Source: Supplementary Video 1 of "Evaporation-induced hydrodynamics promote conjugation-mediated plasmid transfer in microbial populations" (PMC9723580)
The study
The authors mix Escherichia coli donor and recipient strains in 2 µl droplets, incubate them under non-evaporative conditions, evaporative conditions, or evaporative conditions with polyethylene glycol (PEG) added to the agar, and compare where the cells lie and how much conjugative plasmid transfer occurs.

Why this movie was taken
It follows the cells while a droplet dries without PEG. The cells are E. coli K12, the recipient strain, carrying the non-conjugative plasmid pNW33n, which encodes green fluorescent protein, so cells appear green. In the evaporative treatment, droplets sit on agar at 30% relative humidity. Starting density is given as 10^5 CFU/µl. Single panel, fluorescence recorded at 488 nm, 10× magnification, on a confocal microscope according to the main text. Shown at 20× speed. No clock, scale bar or labels are visible in the frames supplied; the real duration is not stated. The curved boundary is not labelled; it is probably the droplet edge.

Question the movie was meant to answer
Does the distribution of cells within a droplet change as the water evaporates, and if so, how and where?

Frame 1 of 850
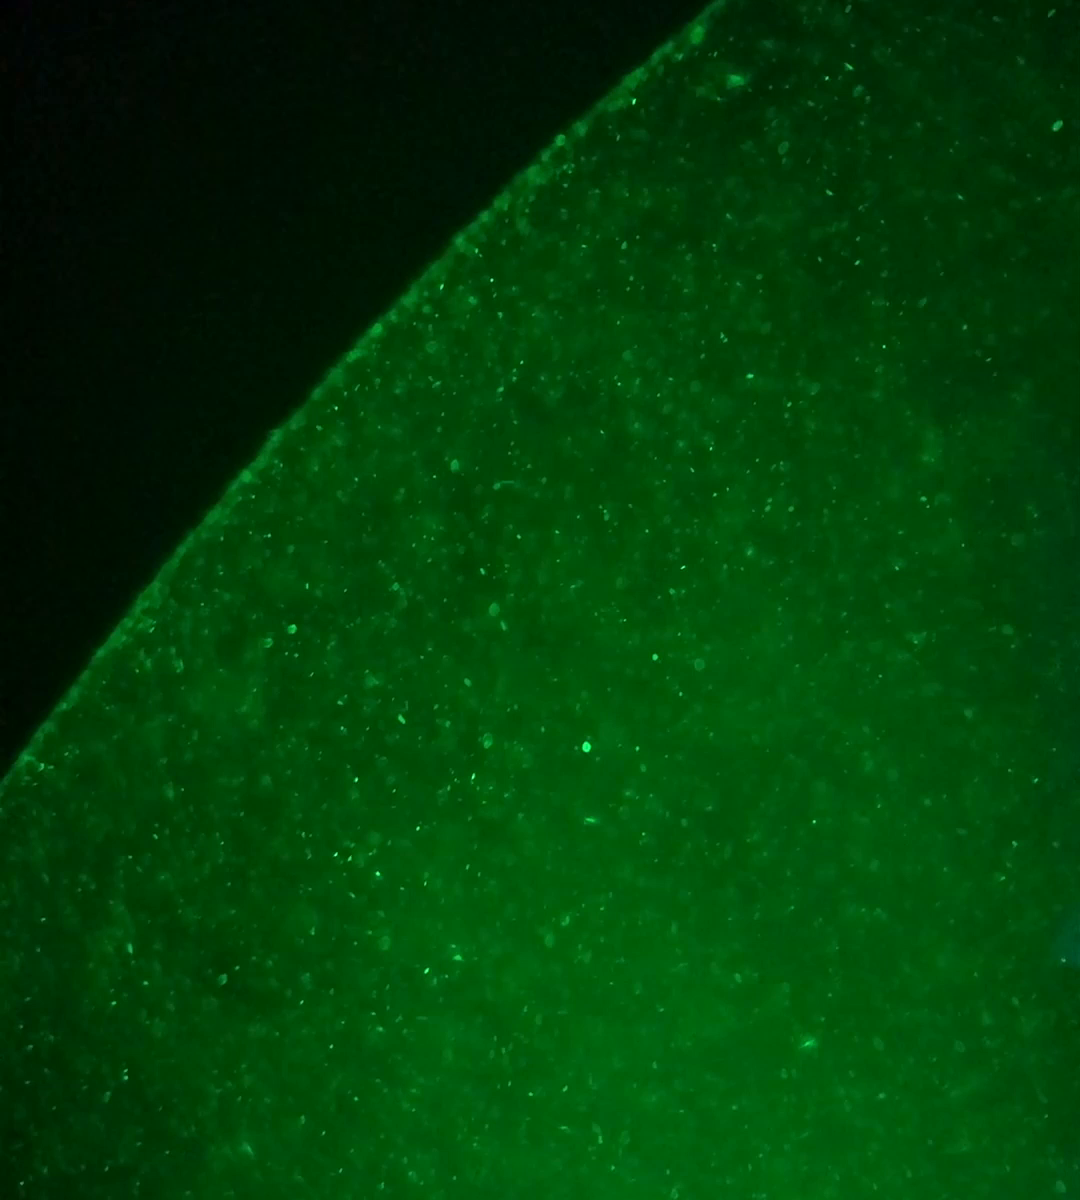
The system is a suspension of E. coli K12 recipients in a drying droplet, each cell carrying GFP from a plasmid that cannot transfer itself, so fluorescence here reports where cells are, not conjugation. Conjugation needs donor and recipient to touch. At 10^5 CFU/µl, evenly spread cells would lie about 20 µm apart, roughly ten cell lengths, so encounters should be infrequent unless something concentrates them. Evaporation could do that: in other drying drops whose edge stays pinned, water lost at the thin rim is replaced by outward flow, which carries particles to the edge. Swimming, settling and absorption of water by the agar could also move cells. The movie tests whether and where cells redistribute.

At the start, the population is still largely dispersed. Single cells appear as sharp specks or short rods, with blurred discs that are probably cells at other depths, scattered throughout the liquid. The diffuse glow strengthens toward the interior, probably because the deeper liquid there holds more out-of-focus cells, though uneven illumination could contribute. A narrow band of blurred cells already follows the probable contact line, while the agar outside is empty. That band may be early accumulation, but light gathered by the curved meniscus could exaggerate it, and one frame cannot show flow.

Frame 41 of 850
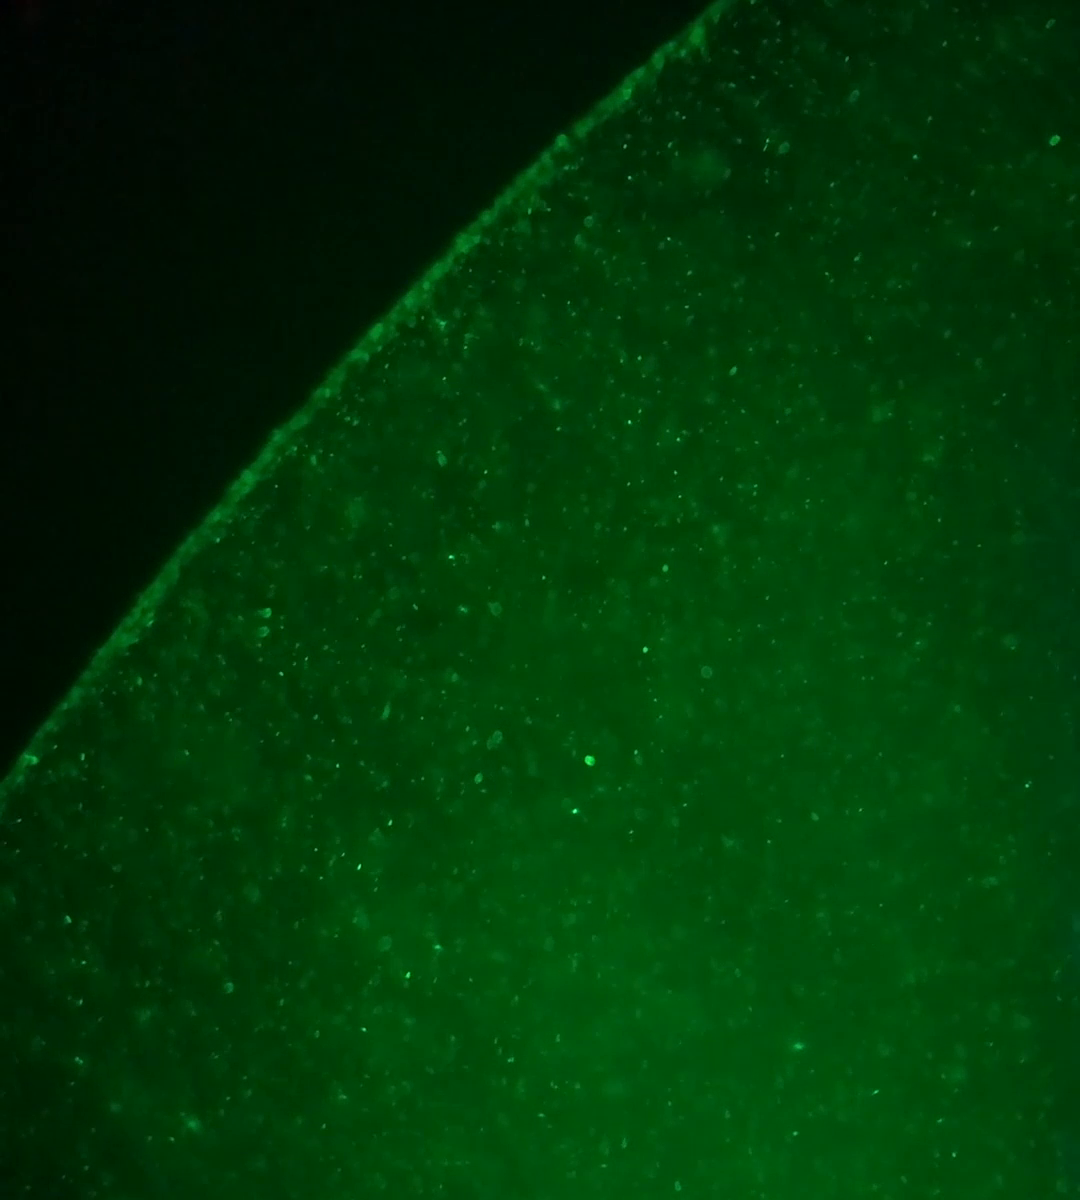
The suspension is starting to deliver cells to its rim, where they are retained. The band of GFP-carrying cells along the contact line grows visibly broader and more continuous, while the line itself stays in place. Growth at a fixed edge favours real accumulation over the purely optical meniscus effect considered earlier, although a changing meniscus could still contribute.

Several cells near the edge drift steadily outward. One neighbouring pair creeps toward the band at unequal rates, whereas some bodies deeper in the drop barely move or shift slightly inward. Slow, directed drift near the rim fits capillary flow replacing water lost at a pinned edge, rather than individual swimming. Cells that hardly move may have settled onto the agar or lie in slower liquid.

The interior also looks slightly dimmer, perhaps because cells are leaving it, but GFP bleaching could do the same. Most of the population remains dispersed, so redistribution is still at an early stage.

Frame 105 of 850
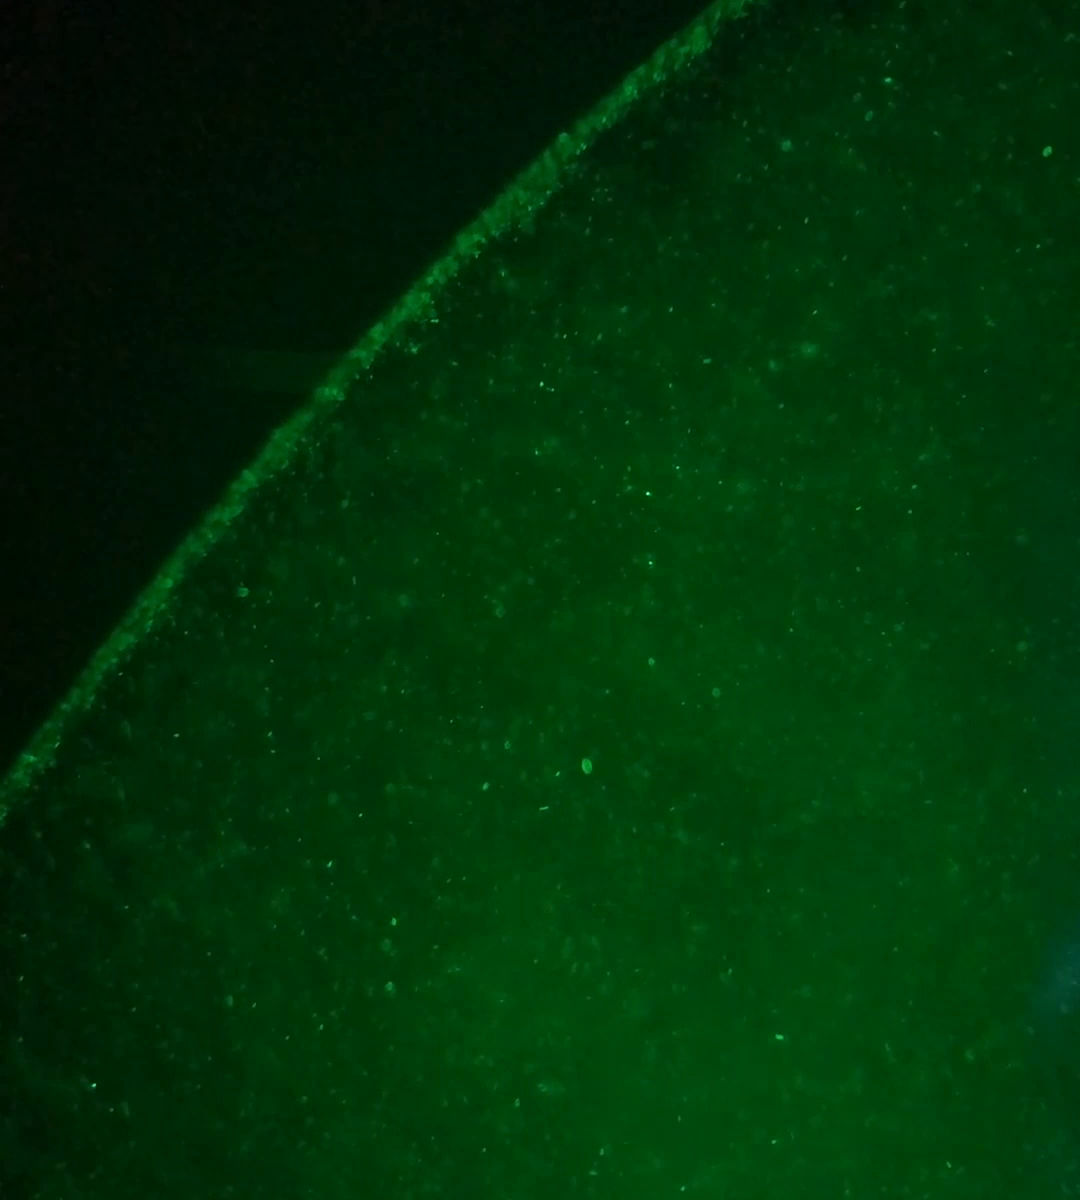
The rim deposit is now growing inward by accretion: its outer edge stays pinned while newly arrived cells settle against its inner side, so the band thickens and becomes grainy with individual cells. Cells are evidently retained on arrival, probably because the liquid wedge there is thin and earlier arrivals block the way. Continued thickening at a fixed edge strengthens the case for real accumulation.

Just inside the band, the liquid has become darker and poorer in cells, as expected if outward flow empties this strip faster than the interior resupplies it; thinning liquid would also remove out-of-focus glow. A body near the rim keeps creeping outward, while a large one deeper in hardly moves, so transport remains uneven. Bleaching may contribute to the wider dimming, but cannot by itself widen the band.

Crowding here shortens cell-to-cell distances, which would favour conjugation if donors were present, though this movie cannot show transfer.

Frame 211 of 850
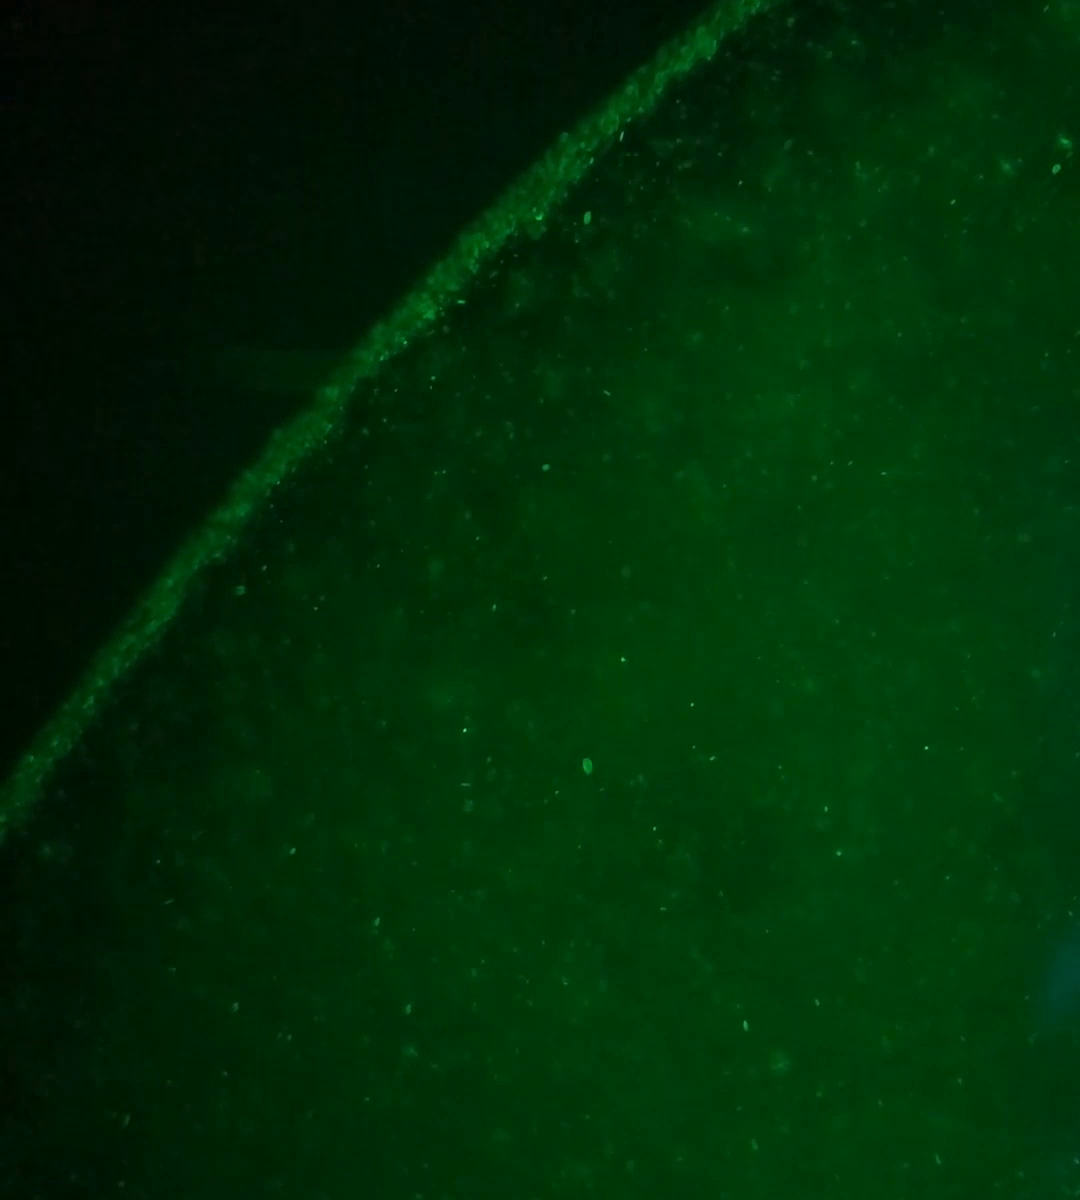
The outward flow is now reaching cells well inside the drop, and the rim deposit keeps growing. One bright body, large enough to be a small clump, travels steadily from the interior almost to the band. It moves faster through mid-journey, then slows just short of the deposit, perhaps because the liquid is thinning or the body is dragging on agar or packed cells. It also sharpens from a blur along the way, as expected if the liquid's falling surface brings it into the focal plane. Such a long, straight path fits carriage by flow better than run-and-tumble swimming.

The band is clearly thicker on its inner side, with its outer edge still pinned. The cell-poor strip beside it has widened, and fewer distinct cells remain farther in, although bleaching or focus could contribute there.

Not everything is carried: the large oval body in the interior stays put, and another near the rim has almost stopped. Both are probably stuck to the agar.

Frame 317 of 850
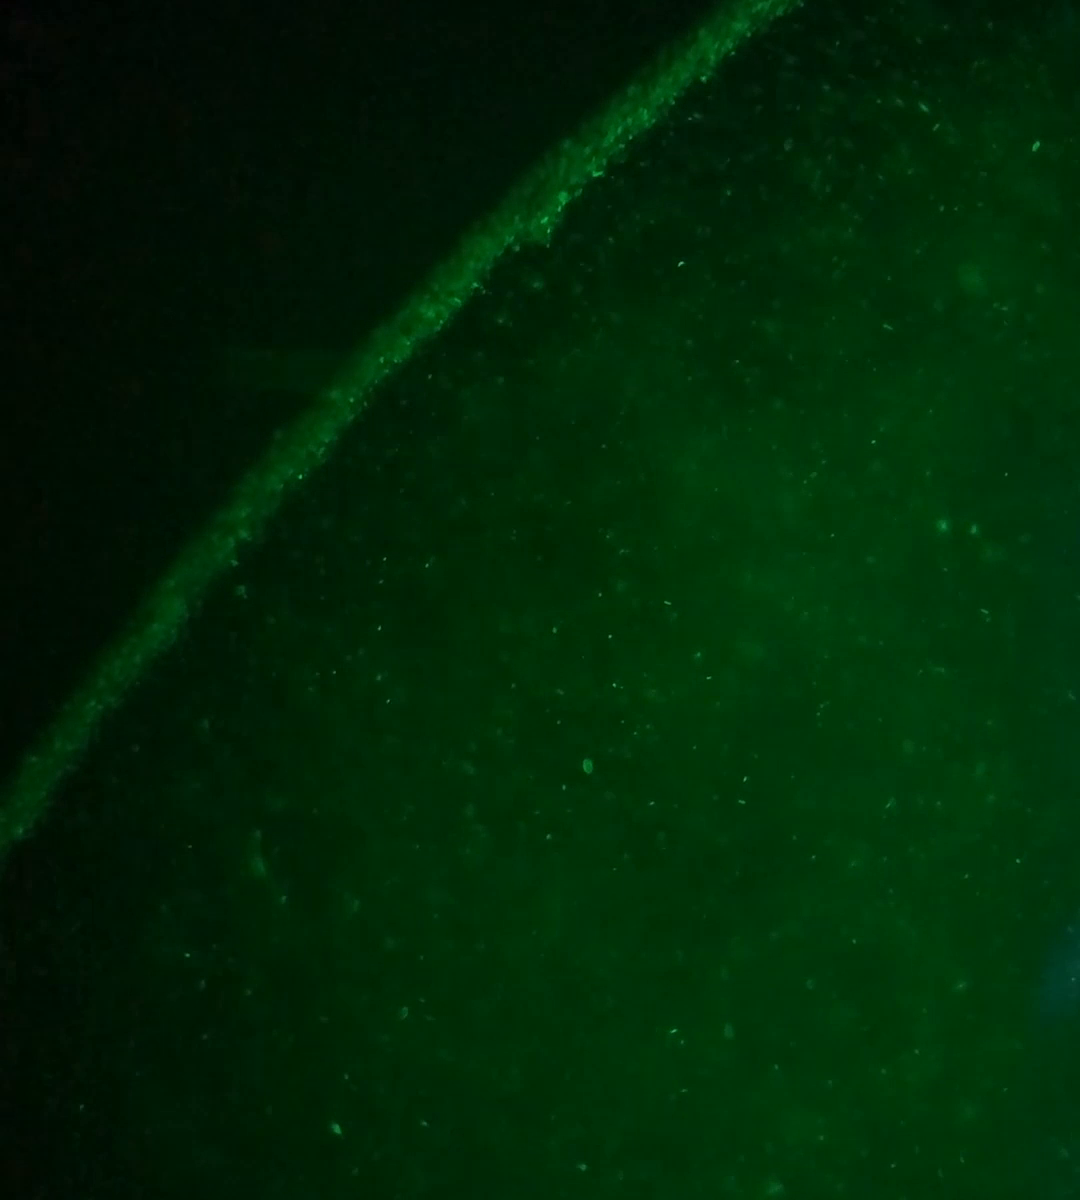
Outward capillary flow now spans a broad sector of the drop, continues to feed the rim deposit and is speeding up: free cells a moderate distance inside the rim cover more than twice the distance per step that they did at the start of this interval. Bodies in widely separated parts of the interior, some blurred and probably still suspended above the focal plane, travel outward along roughly parallel paths. Their shared direction favours bulk flow over independent swimming.

The clump that had slowed just short of the band reaches its inner face, so that slowing was not a permanent arrest. It joins the side of a slight bulge that was already there, and the bulge then grows as bright cells gather on it, as expected if a local projection intercepts later arrivals.

Elsewhere the band also thickens inward, while its outer edge remains pinned. Its oldest, outermost part dims as the bright crest moves to newer cells; bleaching or focus probably contributes, so brightness there does not report cell loss. The dark strip reaches farther into the drop, consistent with thinning liquid and cell export. Transport remains selective: the large interior oval has not moved, and another clump creeps outward and then nearly stops, probably caught on the agar.

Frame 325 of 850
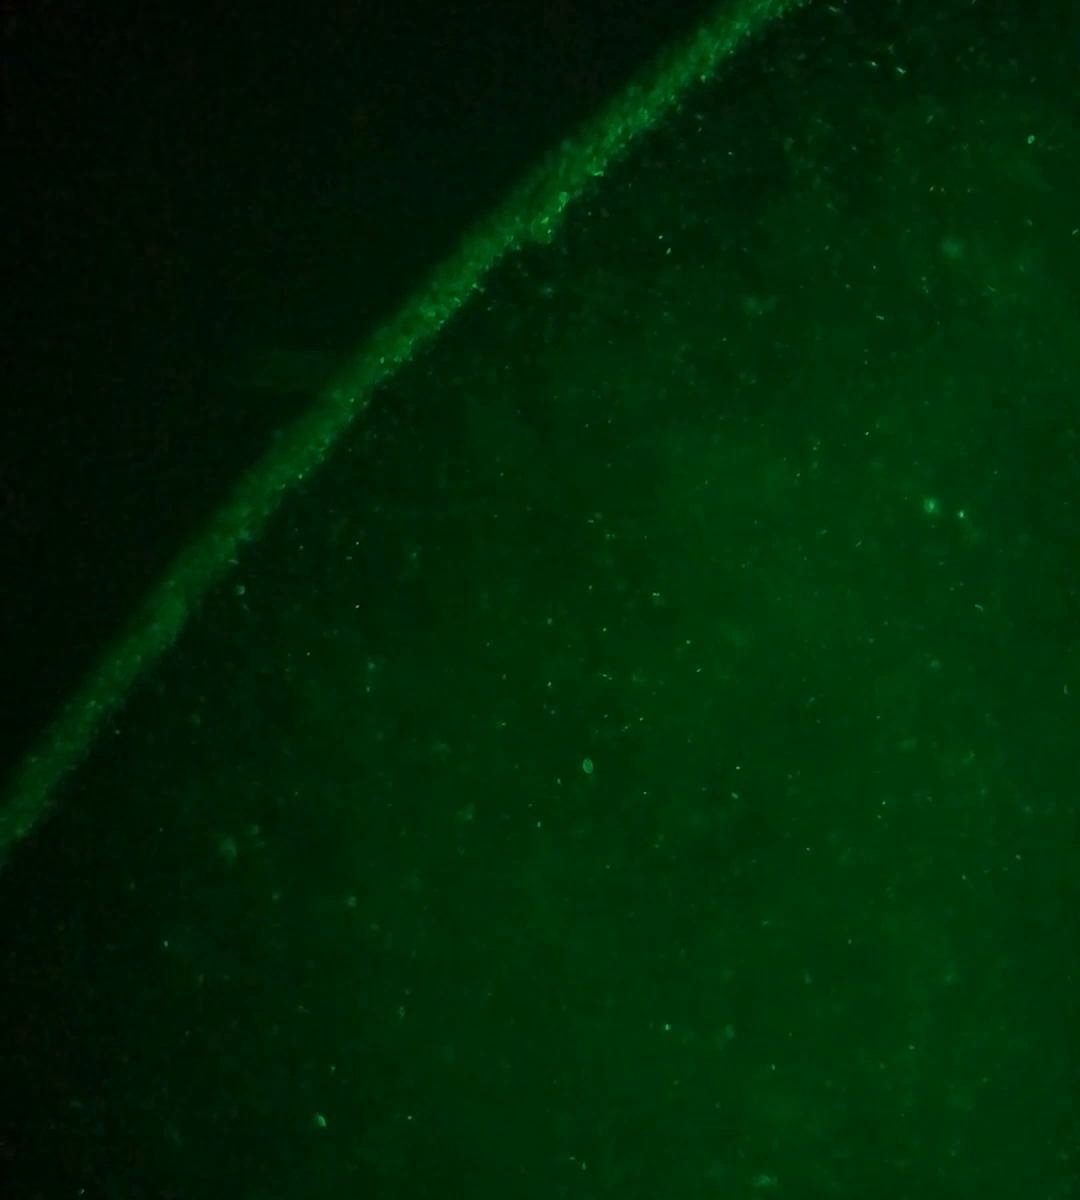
Over this brief interval the drop keeps exporting cells, and the outward flow proves to be radial. Cells facing different parts of the rim each head for their nearest stretch of it, so the paths fan out slightly; my earlier "roughly parallel" was too simple. Such coordination fits water replacing rim evaporation, since cells swimming independently should not share this pattern.

Neighbours travel at unequal speeds. A strongly blurred body outpaces several sharp cells around it, while the interior oval and a few other bodies stay fixed. In a thin liquid layer, flow is zero at the substrate and faster above, so slow cells probably lie near the agar and the blurred body higher up. Near the rim, one bright spot becomes two specks that move apart, perhaps two cells separated by this shear, or simply resolved as they turn.

The band and its bulge do not visibly grow, as expected when accretion is slow compared with transit.

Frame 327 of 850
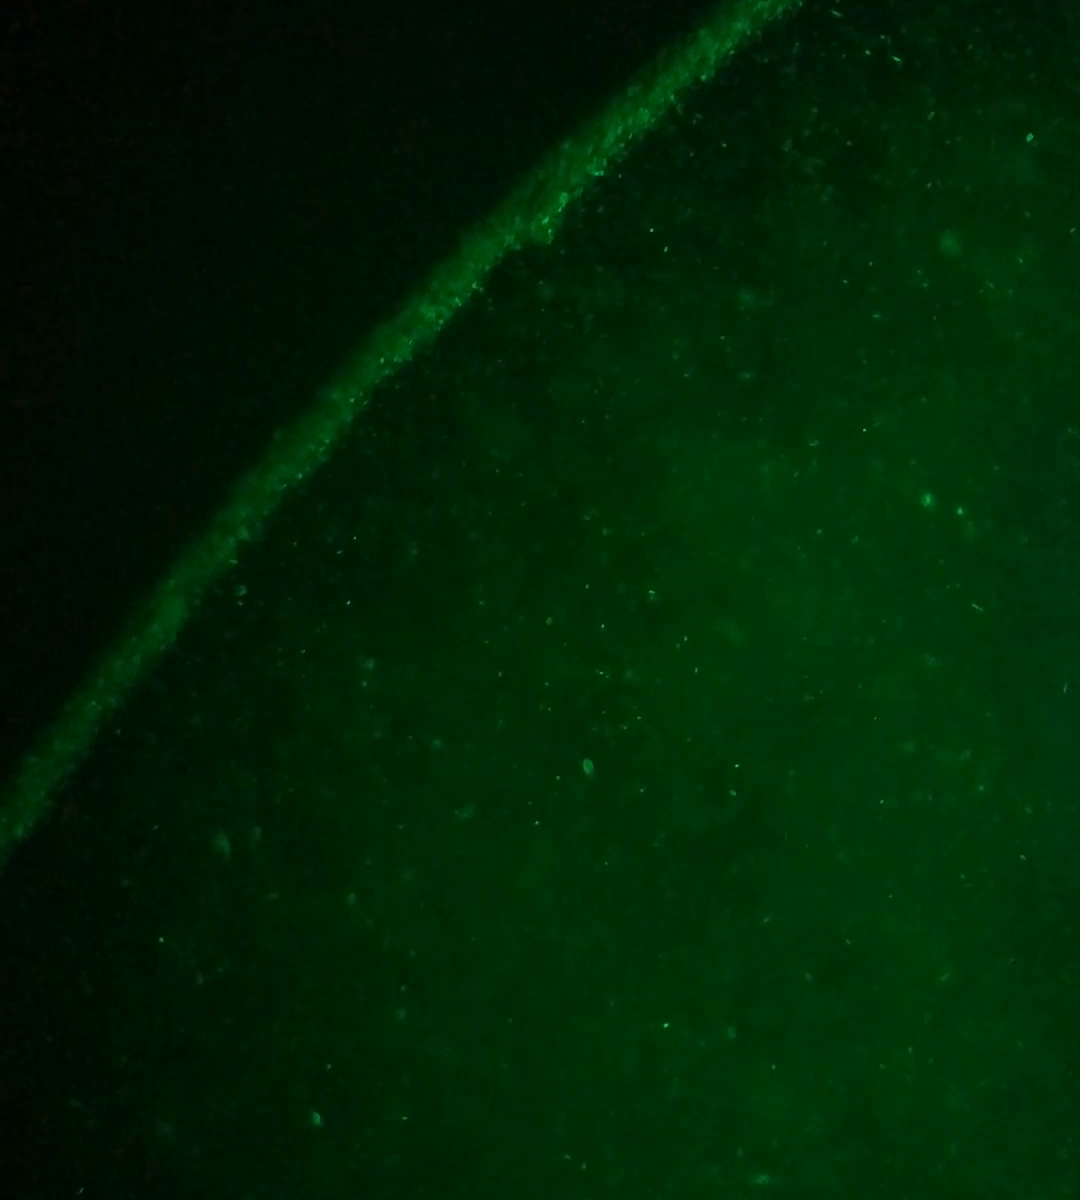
The drop continues to carry cells radially outward, with no visible change of regime over this very short interval. Many free cells take a small step toward their nearest stretch of rim, while the interior oval and several other specks hold still. This persistence points to sustained capillary flow rather than a passing disturbance.

Two close specks inside the rim near the bulge, probably the pair noted last time, draw farther apart. Both move outward, but one covers roughly three times the distance of the other. The growing gap favours two separate cells over one body resolved as it turned. The slower cell probably lies nearer the agar, where viscous drag holds the liquid back, though intermittent contact with the agar or some swimming could also slow it.

The band, its bulge and the cells packed along its inner face stay in place, so retention at the rim holds while individual arrivals remain too few to thicken the deposit visibly.

